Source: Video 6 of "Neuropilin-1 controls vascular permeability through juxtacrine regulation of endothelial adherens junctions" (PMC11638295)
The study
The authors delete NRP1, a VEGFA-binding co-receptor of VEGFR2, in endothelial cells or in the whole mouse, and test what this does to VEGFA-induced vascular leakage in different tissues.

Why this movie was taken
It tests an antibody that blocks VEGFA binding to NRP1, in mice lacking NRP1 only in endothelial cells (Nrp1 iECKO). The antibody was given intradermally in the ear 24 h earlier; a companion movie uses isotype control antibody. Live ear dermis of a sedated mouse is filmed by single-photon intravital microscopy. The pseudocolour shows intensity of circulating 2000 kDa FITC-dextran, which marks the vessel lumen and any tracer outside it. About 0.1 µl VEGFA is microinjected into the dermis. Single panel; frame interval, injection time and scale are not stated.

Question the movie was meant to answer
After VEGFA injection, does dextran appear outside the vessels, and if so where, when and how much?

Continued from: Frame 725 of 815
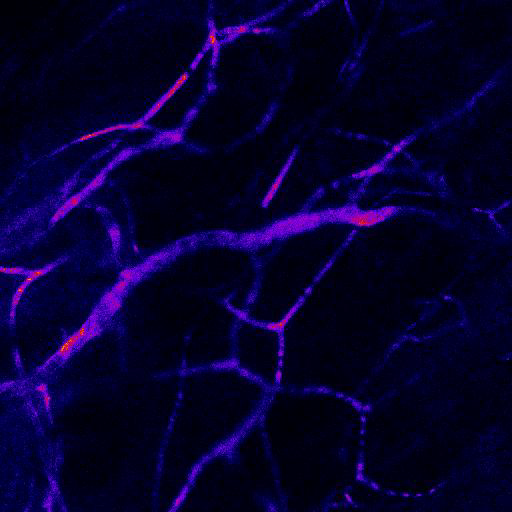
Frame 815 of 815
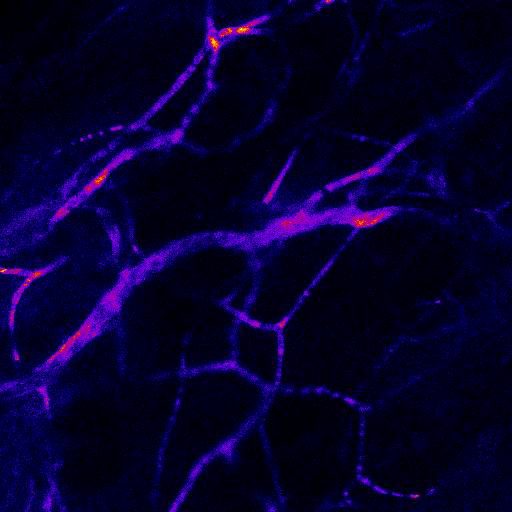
The endothelium opens late at a new site: the broad vessel's flank, between the lower end of the short straight capillary and the small branch that joins beside it. This interstitium was dark and steady until about frame 770; dextran then appears against the wall and rises about fourfold by frame 815, spreading outward by roughly one vessel width and engulfing the tip of the straight capillary. The signal falls off smoothly from the wall, the vessels hold position, and the opposite wall stays much sharper, so this is a spreading leak. It begins before the joining branch fills to a nearly continuous column, and it lies beside that branch, so luminal filling does not account for it.

Its growth is faster than at the earlier sites, and it is still growing when the movie ends. No jolt precedes it. VEGFA spreading slowly through the dermis could have reached this segment late; local injury or prolonged illumination could also open a venule, and nothing here separates these.

The earlier leak sites are unchanged apart from slow thinning inside the curved vessels and slight brightening below the lower junction, and the mesh interstitium stays dark. Fading of the distant loop allows slight tilt, too small to explain the new cloud.

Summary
Resting venular and capillary endothelium confines 2000 kDa dextran to plasma; in skin, VEGFA acting through VEGFR2 loosens junctions and releases it. Here endothelial NRP1 is deleted, and the antibody should block VEGFA binding to NRP1 on other dermal cells. For the first 120 or so frames the barrier held. The dermis was jolted at frame 39 and sprang back, then was repeatedly displaced at frames 77–121 while signal across the network fell by about half; this is the probable injection, though no needle is seen. From about frame 140 dextran leaked where two curved small vessels join the broad vessel and into the wedge beside the fork, and from about 185 at the broad vessel's lower junction. The haze grew to about frames 370–450, then levelled off and partly thinned. It persisted through focal swings at 275, 371, 453–455 and 585–591, so tilt does not explain it. A new, faster leak opened on the broad vessel's far flank from about 770. Meanwhile red cells and cell-poor plasma made capillaries alternate between beaded and continuous.

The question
Yes. Dextran appears outside the vessels, but weakly and at a few places. Taking frames 77–121 as injection, the first leak follows about 20–65 frames later. Interstitial signal rises roughly two- to fourfold at the early sites and about fourfold at the late flank, while the interstitium among the mesh capillaries stays dark. About 5–6% of the tissue between vessels gains clear signal. In the companion movies without antibody (by file order, the Cre-negative control and the NRP1-deleted mouse), leakage floods most of the tissue between vessels. The isotype movie, again by file order, shows an early jolt with dimming followed by a focal leak; it gains signal over 11–14% at the same threshold, but that movie is brighter, so a difference is not established. One movie per condition cannot credit the antibody. Earlier reports also disagree on whether blocking NRP1 reduces intradermal leakage (PMC8146136).

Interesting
First, the early leaks plateau. In ear skin, a plateau outside the wall is taken to mark closure, within 6–12 minutes (PMC6048163). Resealing is likely here; moderate confidence, since dispersal could balance a continuing leak. A second tracer, injected after the plateau, would show whether junctions had closed.

Second, a flank of the same vessel that stayed tight for hundreds of frames opens late, without a jolt. Slow VEGFA spread, local injury or light damage could do it; low confidence in any one. A co-injected dye to map VEGFA, and an illumination-only control, would decide.

Third, the early leaks sit where small vessels converge, while the mesh stays tight. Local differences in junctions, VEGFA dose or remaining perivascular NRP1 could set this. Low to moderate confidence; staining the same field for VE-cadherin, claudin-5 and NRP1 would test it, as skin vessels rich in claudin-5 resist VEGFA-induced leakage (PMC6048163).

